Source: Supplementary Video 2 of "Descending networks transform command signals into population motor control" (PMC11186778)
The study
DNs carry signals from the brain to motor circuits in the ventral nerve cord. The authors activate small sets of DNs with light in tethered adult female flies and record from other DNs whose cell bodies lie in the gnathal ganglia (GNG), at the back of the brain.

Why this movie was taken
Laser activation may be unnatural, so the same flies were also filmed behaving without it. Left: 5 s laser stimulation of the neck (CsChrimson in DNp09, aDN2 or MDN; red circle = laser on). Right: spontaneous forward walking, grooming prompted by a 5 s humid air puff, or spontaneous backward walking on a wheel (white circle = behaviour or puff detected). Parts run in that order. Top: event-triggered average of GCaMP6s in GNG DN axons, in a two-photon cross-section of the neck connective (vertical, dorsal-ventral; horizontal, medial-lateral); colour is normalised ΔF/F, blue negative to red positive. Bottom: four side-view camera images per condition. Imaged at about 16 Hz; no clock or scale bar.

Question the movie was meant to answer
How does GNG DN activity during laser stimulation compare with that during the corresponding natural behaviour, for each DN type?

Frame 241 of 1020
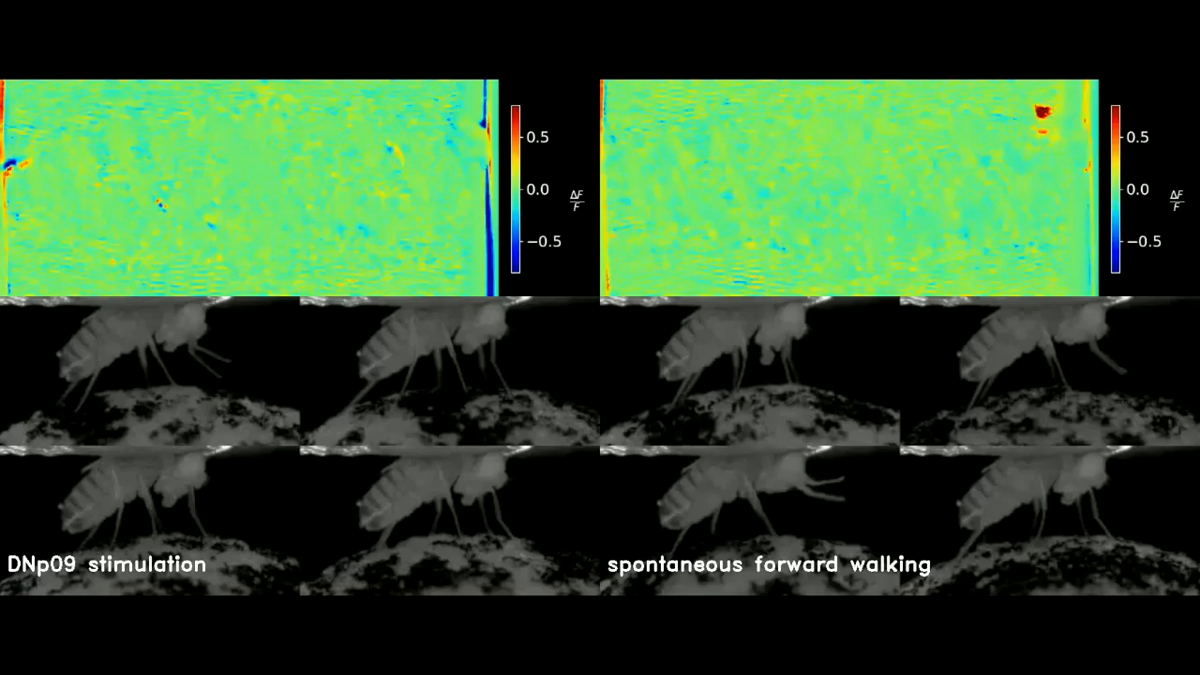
Descending neurons are the narrow channel between the fly's brain and the leg and body circuits of its ventral nerve cord. Their axons run through the neck connective, seen here in cross-section, so each small spot can be one axon, and GCaMP6s reports the calcium that rises when it fires. The labelled axons belong to DNs with cell bodies in the GNG, a region that receives input from many other DNs. In other work, activating DNp09 drives forward walking; the test is whether it recruits GNG DNs in the pattern that accompanies walking the fly starts itself.

The system is now at baseline: neither the laser nor the walking marker is on, and ΔF/F sits near zero across both connectives. Because this is change relative to baseline, the axons need not be silent. Small paired rises and falls are probably residual tissue motion, as are the strong signals along the edges. One intense spot in the dorsal, lateral connective on the spontaneous side could be an active axon or an edge effect.

The camera views look like one tethered fly filmed repeatedly, so they are probably separate trials, and these do not start in one common state. In most the legs are on the ball, but in one trial of each condition the forelegs are held out in front, possibly during grooming, though a still cannot show movement.

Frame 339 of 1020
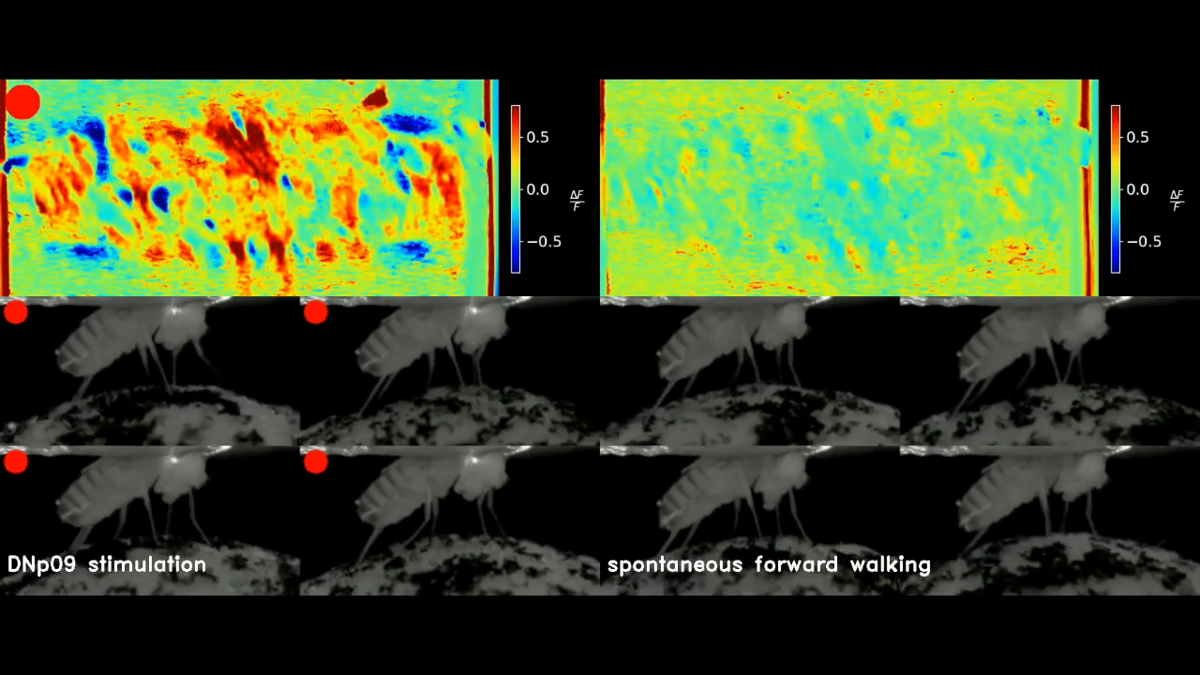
DNp09 stimulation recruits a large set of GNG DNs. At laser onset the connective is still near baseline; GCaMP6s then spreads and climbs for about 2 s, strongest in medial dorsal and ventral axons, and remains high while the laser stays on. This build-up argues against laser leakage, as does the study's no-driver control movie, where the laser evokes almost no comparable increase. It fits sustained firing seen through a slow calcium indicator. DNp09 probably excites these DNs through brain connections, directly or via interneurons. Roughly bilateral decreases in some regions could mean inhibition, but movement of the neck tissue could also shift axons out of place.

The balls turn toward the tail in both conditions, as forward steps would drive them. Spontaneous walking continues well past its marker, which lasts about 1 s in every trial and so does not show when the walking stops. Even so, it brings only a few ventral hotspots and then weak, mixed changes, so movement or leg feedback alone poorly explains the stimulated response. By the end of this interval some trials in both conditions pause; in other work DNp09 activation drives running and then freezing (PMC6135764).

The earlier intense dorsal spot vanished before walking began, making an edge effect more likely.

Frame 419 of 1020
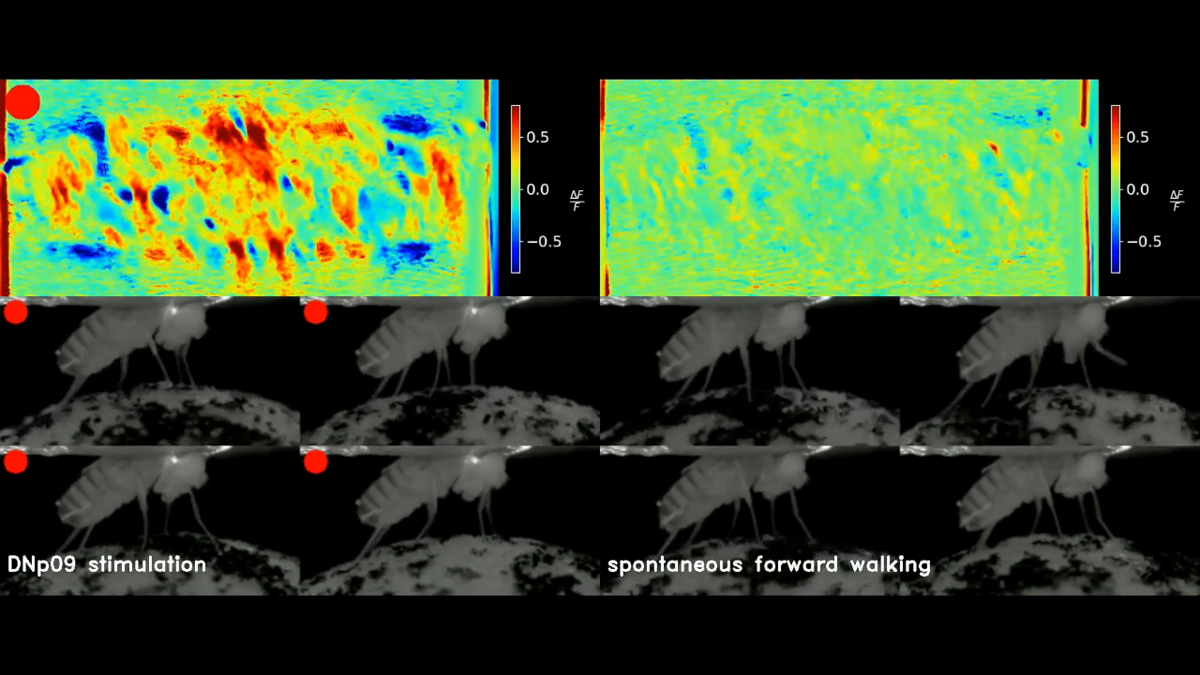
The GNG DNs stay recruited for as long as DNp09 is driven, but their response peaks about 3 s into the laser and then declines. Averaged over the connective, ΔF/F falls from about 0.19 to 0.11; medial axons lose the least, while much of the lateral response disappears. This sag could reflect CsChrimson desensitising, DNp09 synapses depressing, or inhibition building up; the movie cannot separate these. The stable pattern suggests largely the same DNs remain engaged. The bilateral decreases persist in place and deepen slightly, so step-by-step jitter is an unlikely cause, but sustained inhibition and a lasting shift of the neck tissue both remain possible.

Walking does not set this signal. Under the laser the fly moves in bouts: as calcium nears its peak, three of the four filmed trials stand nearly still; all then run again, and two are motionless at the end. The pauses could belong to DNp09's own effect, since it can drive both running and freezing in other work (PMC6135764). Meanwhile three of the four spontaneous trials keep walking almost to the end, with GNG DN calcium near baseline and the weak medial decrease fading to zero; only the fourth stands still. Stepping therefore looks neither necessary nor sufficient for the strong response, although the filmed trials may be only part of the average.

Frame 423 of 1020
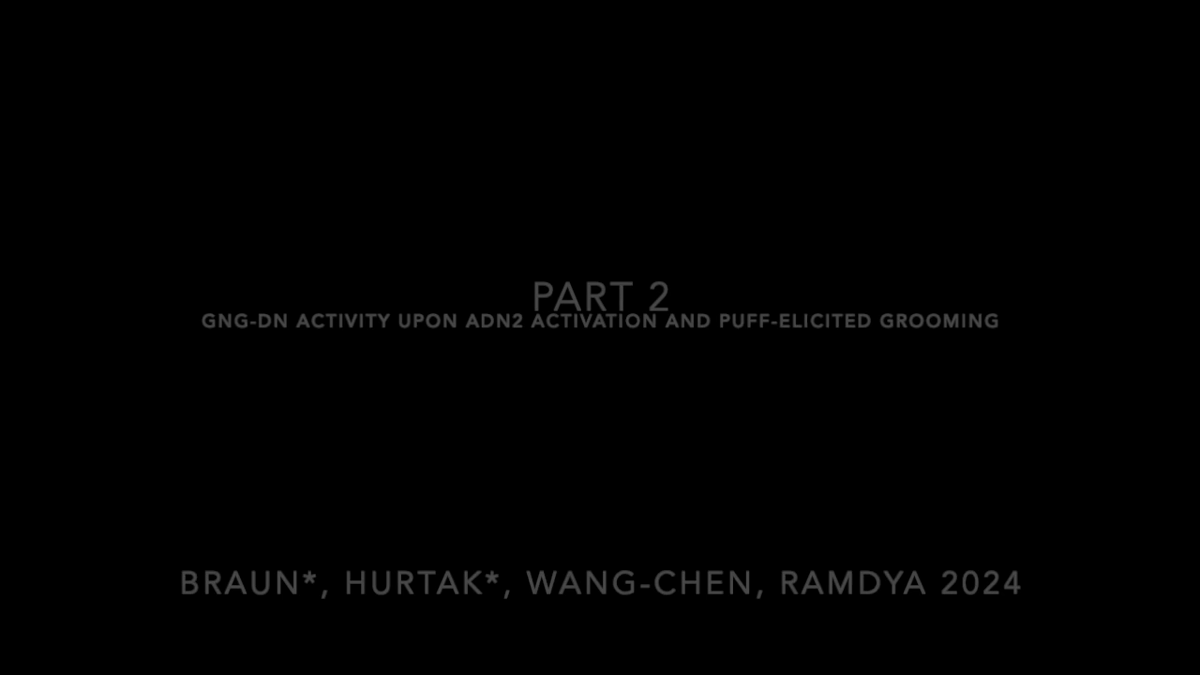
No new fly activity is visible here: the DNp09 part has ended and a title introduces aDN2. The DNp09 recording stopped with the laser still on, so we never see the GNG DNs recover. We therefore cannot tell how quickly their activity would fall without DNp09 drive, or whether the decreases would reverse.

The next comparison asks a different question of the network. In other work, aDN2 belongs to a circuit in which mechanosensory neurons of the antenna, through brain interneurons, excite descending neurons that drive antennal grooming with the forelegs. The laser enters this pathway at aDN2, whereas an air puff should enter upstream, through the antennae. The puff may also reach GNG DNs by other sensory routes or startle the fly, so any signal it evokes need not come from aDN2 or from grooming itself.

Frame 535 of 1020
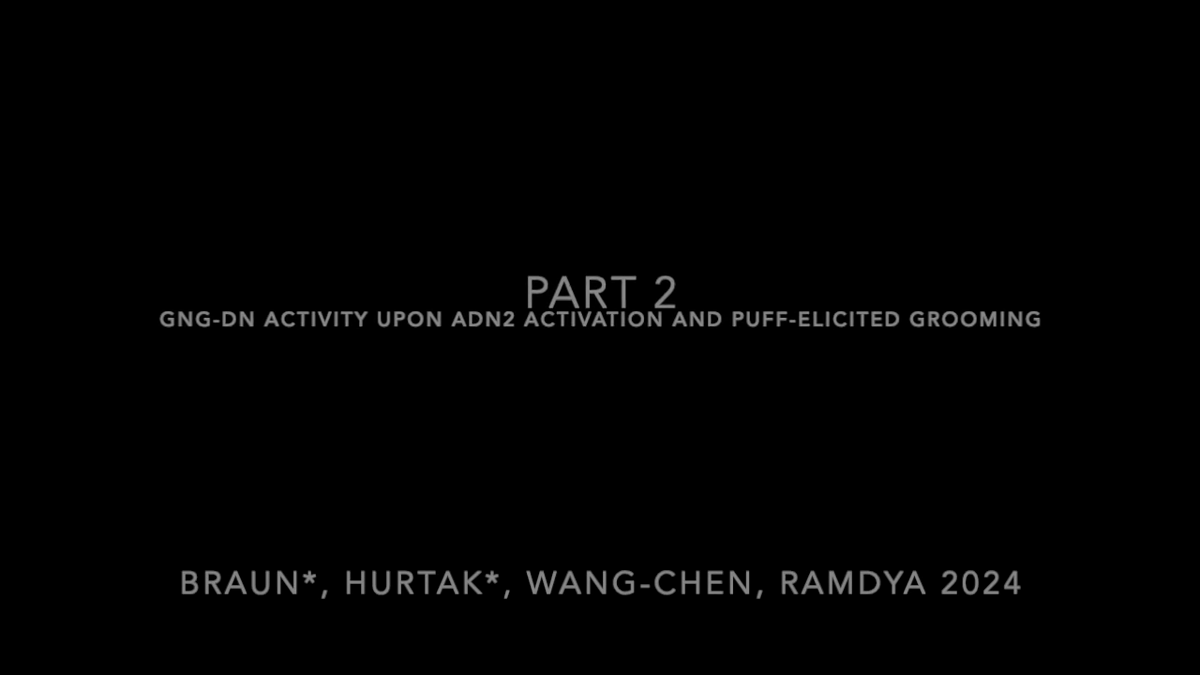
No fly or neural activity is visible over this interval, because the title for the aDN2 part stays up throughout. The gap therefore says nothing about how GNG DNs recover from DNp09 drive. The next part probably uses different flies, since CsChrimson has to be targeted to aDN2 instead of DNp09, so its baseline should not be read as a continuation of the earlier activity.

The grooming comparison should be better matched in time than the walking one, since the laser and the humid puff both last 5 s. Shared axons responding to both would fit a common grooming network, but would not prove it. Axons responding only to the puff could carry other sensory or arousal signals, while those responding only to the laser could reflect unusually strong or synchronous aDN2 firing.

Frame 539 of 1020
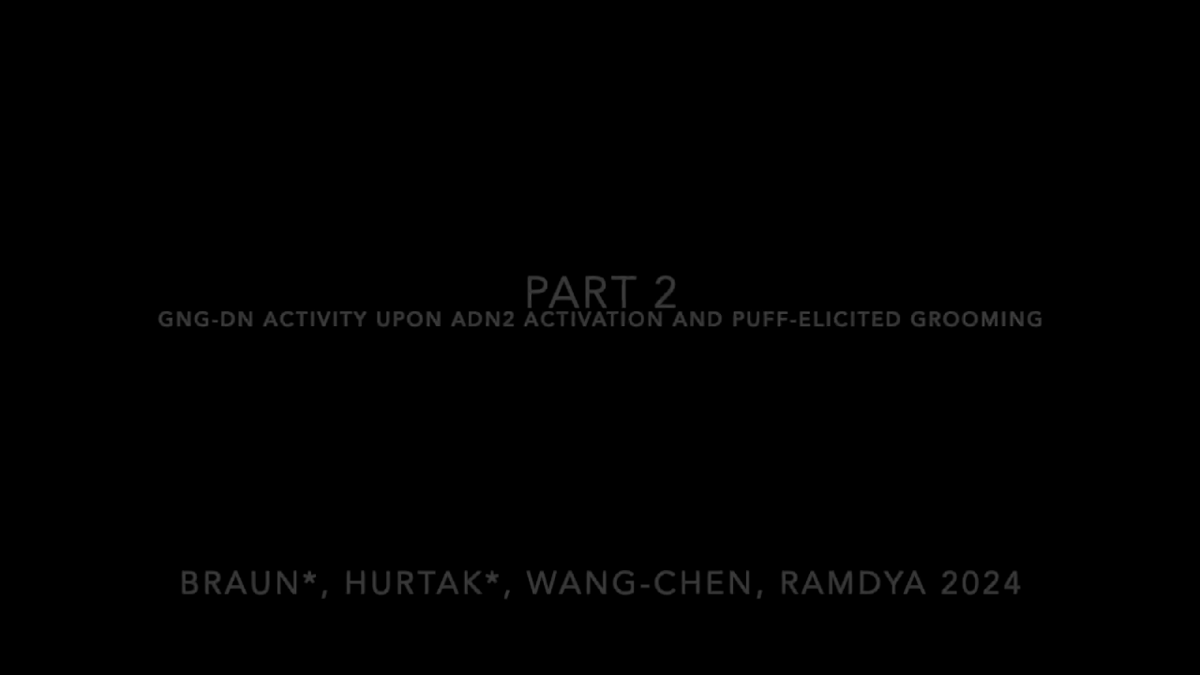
No fly or neural activity is visible in this interval: the aDN2 title is only fading out, so the state of the GNG DNs is still unknown and the earlier readings stand.

One caution on my last note: matching 5 s of laser with 5 s of puff matches the stimuli, not necessarily the grooming. A fly may start grooming late or continue after the air stops, so leg movement has to be judged from the cameras, not from the marker. GNG DN calcium that rises right at puff onset, before the forelegs reach the head, would point to sensory drive or startle. Calcium that follows the foreleg movements would fit a grooming-related signal better, although the slow indicator and the averaging across trials will blur that distinction.

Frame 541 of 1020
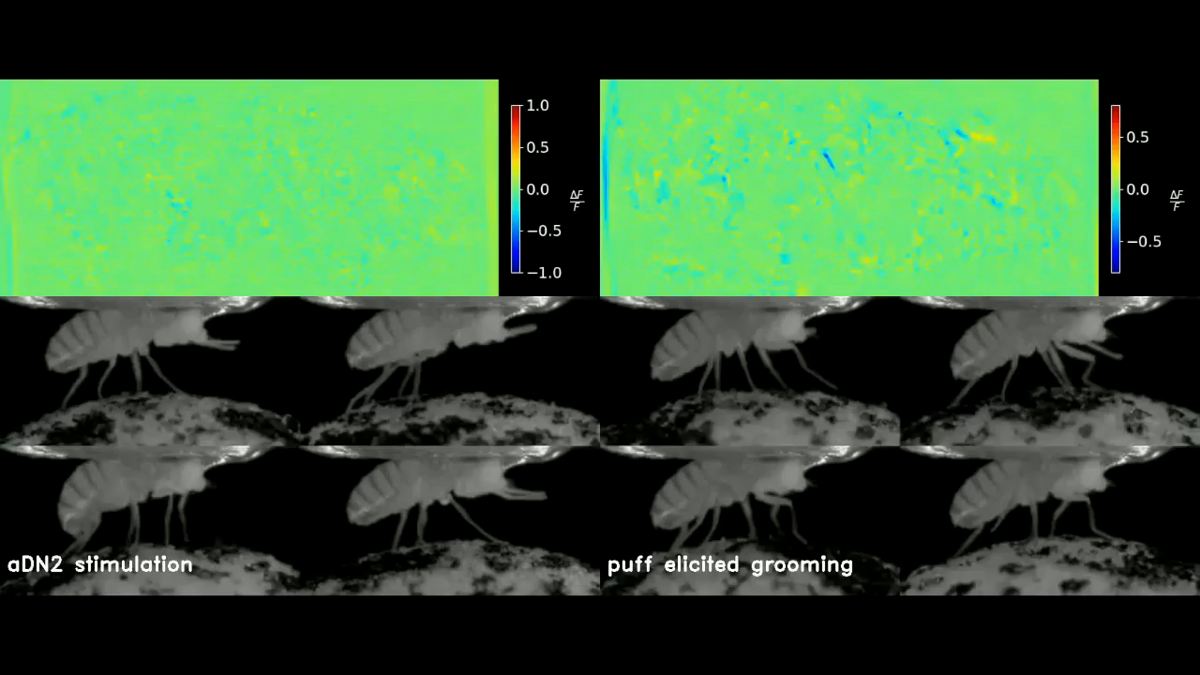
The GNG DNs are at baseline before either stimulus: neither the laser nor the puff marker is on, and GCaMP6s ΔF/F is near zero across most of the connective. The puff average is more mottled, with thin decreases, some lying beside increases. That pairing suggests slight movement of the neck tissue rather than neighbouring axons being switched off and on, and its narrower ΔF/F scale exaggerates it. Fewer averaged trials could also add noise.

The fly is not uniformly at rest at the start of these trials. Before any aDN2 drive, three of the four show the forelegs held out in front of the head, while most puff trials show them down toward the ball. A still cannot show whether the forelegs are rubbing or merely held up, or whether the other legs are stepping. Any grooming or walking under way would be included in the baseline, and activity tied to it would make a later response look smaller, or read as a decrease if the behaviour stopped.

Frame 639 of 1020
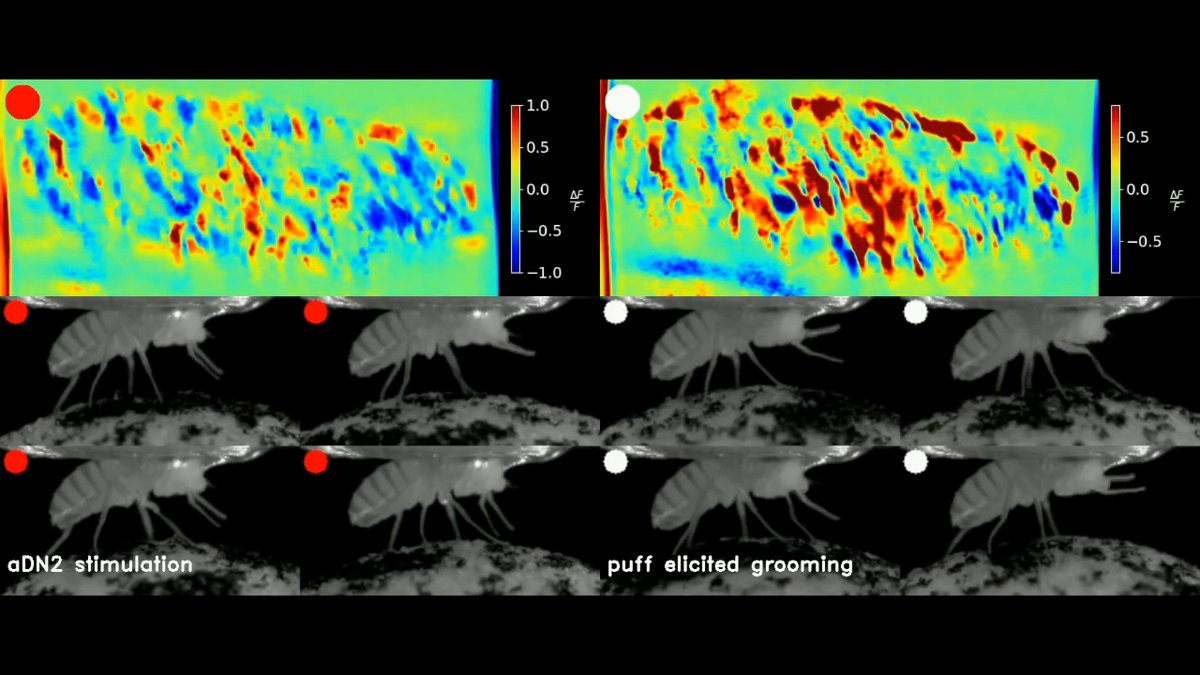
ADN2 drive arrests walking and leaves the forelegs working at the head, while the air puff engages GNG DNs more strongly, reversing the DNp09 comparison. Before the laser, the ball was turning under moving legs in three of the four aDN2 trials; within about 0.6 s of onset all the balls stop and the forelegs move at the head in three trials, consistent with grooming. The fourth soon holds nearly still. Before the puff the fly was also walking in most trials; it stops less uniformly, one ball turning for about 1 s more, and then lifts its forelegs repeatedly.

Both maps are flat just before onset. GCaMP6s then builds after the puff into intense medial and dorsal-rim signals, while aDN2 produces a modest medial rise in a patchy map where decreases soon cover more area than increases. Some lateral and dorsal hotspots appear in similar places in both, suggesting shared grooming-related axons; the extra puff signal could reflect wider sensory drive, arousal or more vigorous movement.

The decreases have two likely sources besides inhibition. Walking was part of the baseline, so walking-related DNs may simply fall quiet; in another DN population, more neurons encoded walking than head grooming (PMC9605690). Neck displacement is the other, since opposite-signed bands grow at the two lateral edges. Neither explains the broad medial puff increase well.

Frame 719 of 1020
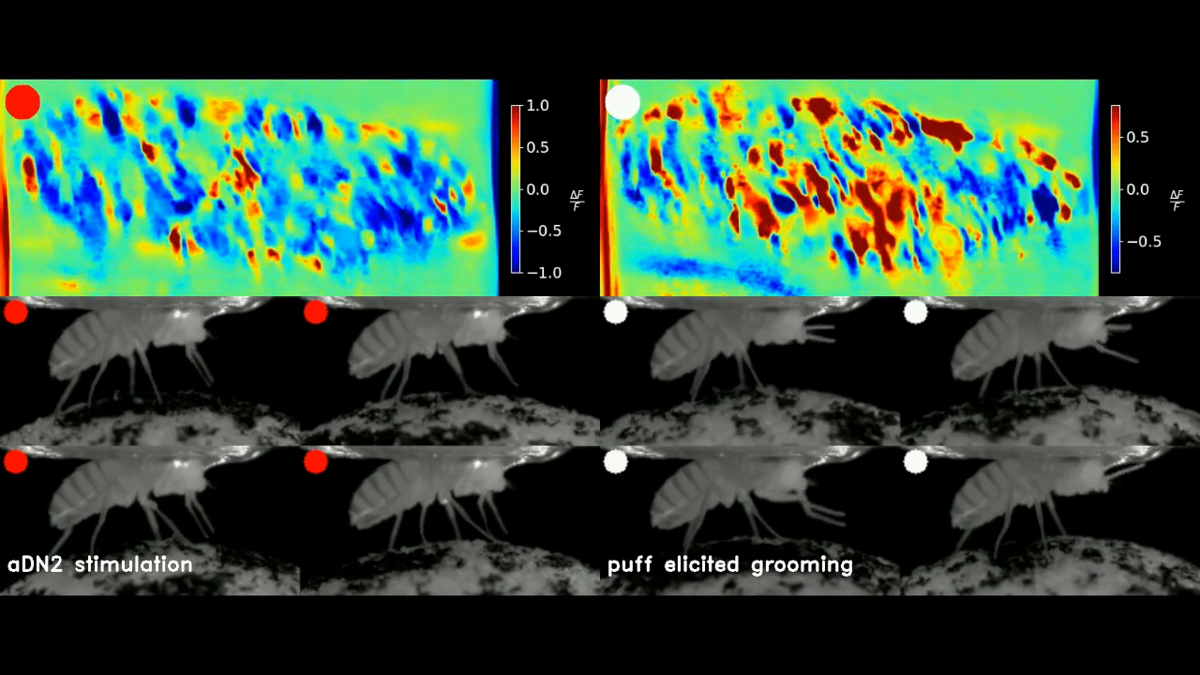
The two conditions now diverge: in puff trials the forelegs keep moving and GNG DN calcium stays high, whereas aDN2-driven trials go quiet with the laser still on. Their forelegs come down and barely move, the balls stay motionless, and the GCaMP6s map drifts until about 70% of it is below baseline, sparing a few medial and ventral axons. In other work aDN2 activation sustained grooming until the light ended (PMC4599031), so aDN2 drive may be losing its effect here, through CsChrimson desensitisation, synaptic depression or growing inhibition.

The decreases may largely reflect lost walking. Three of these trials had the ball turning during the baseline, so DNs active then would drop below zero in a standing fly. In the study's stimulation-only movie, similar decreases under aDN2 fade once the laser ends and walking resumes, which fits this reading and makes a lasting focus shift less likely.

In puff trials the forelegs alternate between the head and lowered positions, so lowered forelegs are pauses rather than the end of grooming. Two balls also turn for part of this time, mixing steps into the average. The medial signal eases only by about a fifth while lateral decreases spread, fitting sustained sensory or grooming-related drive, though slow calcium would smooth over individual strokes.

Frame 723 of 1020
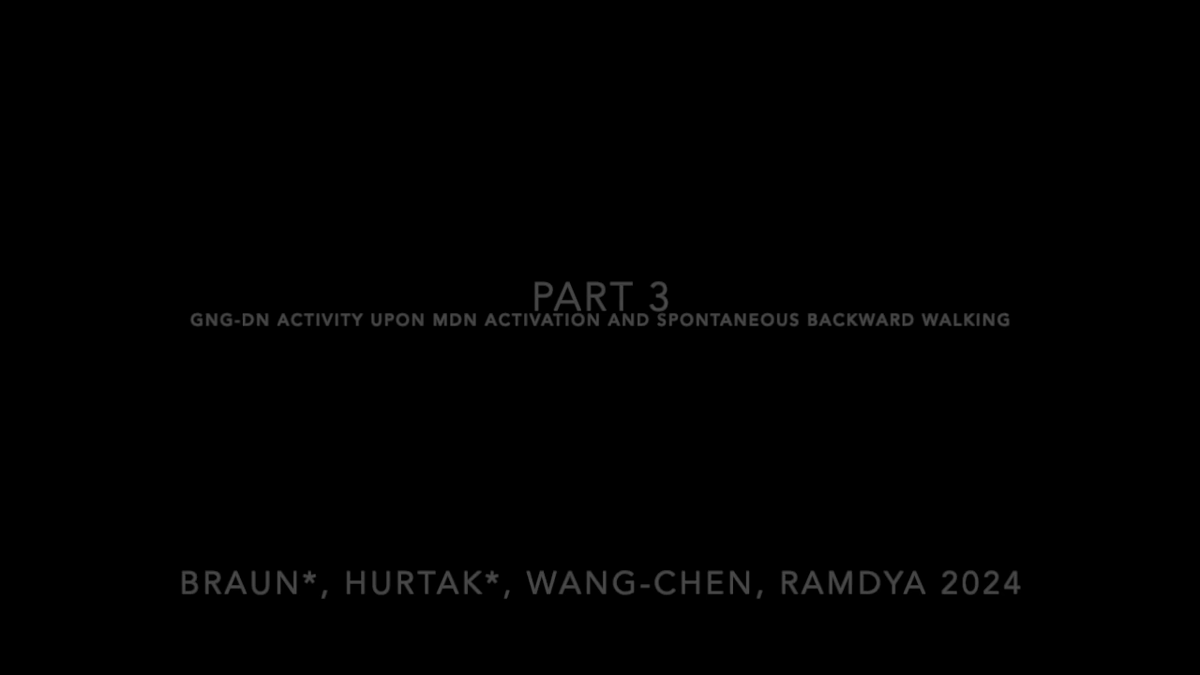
No fly or neural activity is visible here: the aDN2 part has ended and a title introduces MDN. The laser and puff markers were both still on at the cut, so we cannot tell whether the mostly negative map under aDN2 drive would return to baseline, which a slow focus shift might not do, or how long the puff-evoked activity would outlast the air.

MDNs are the "moonwalker" descending neurons. In other work, activating them makes flies walk backward, partly through direct contact with leg circuits in the nerve cord. MDN might therefore reverse walking while recruiting few GNG DNs, so a weak response would not mean the drive had failed. Spontaneous backward walking is filmed on a wheel, where leg load and feedback may differ from those on a ball. If the MDN flies are on a ball, a difference between the maps could partly reflect that.

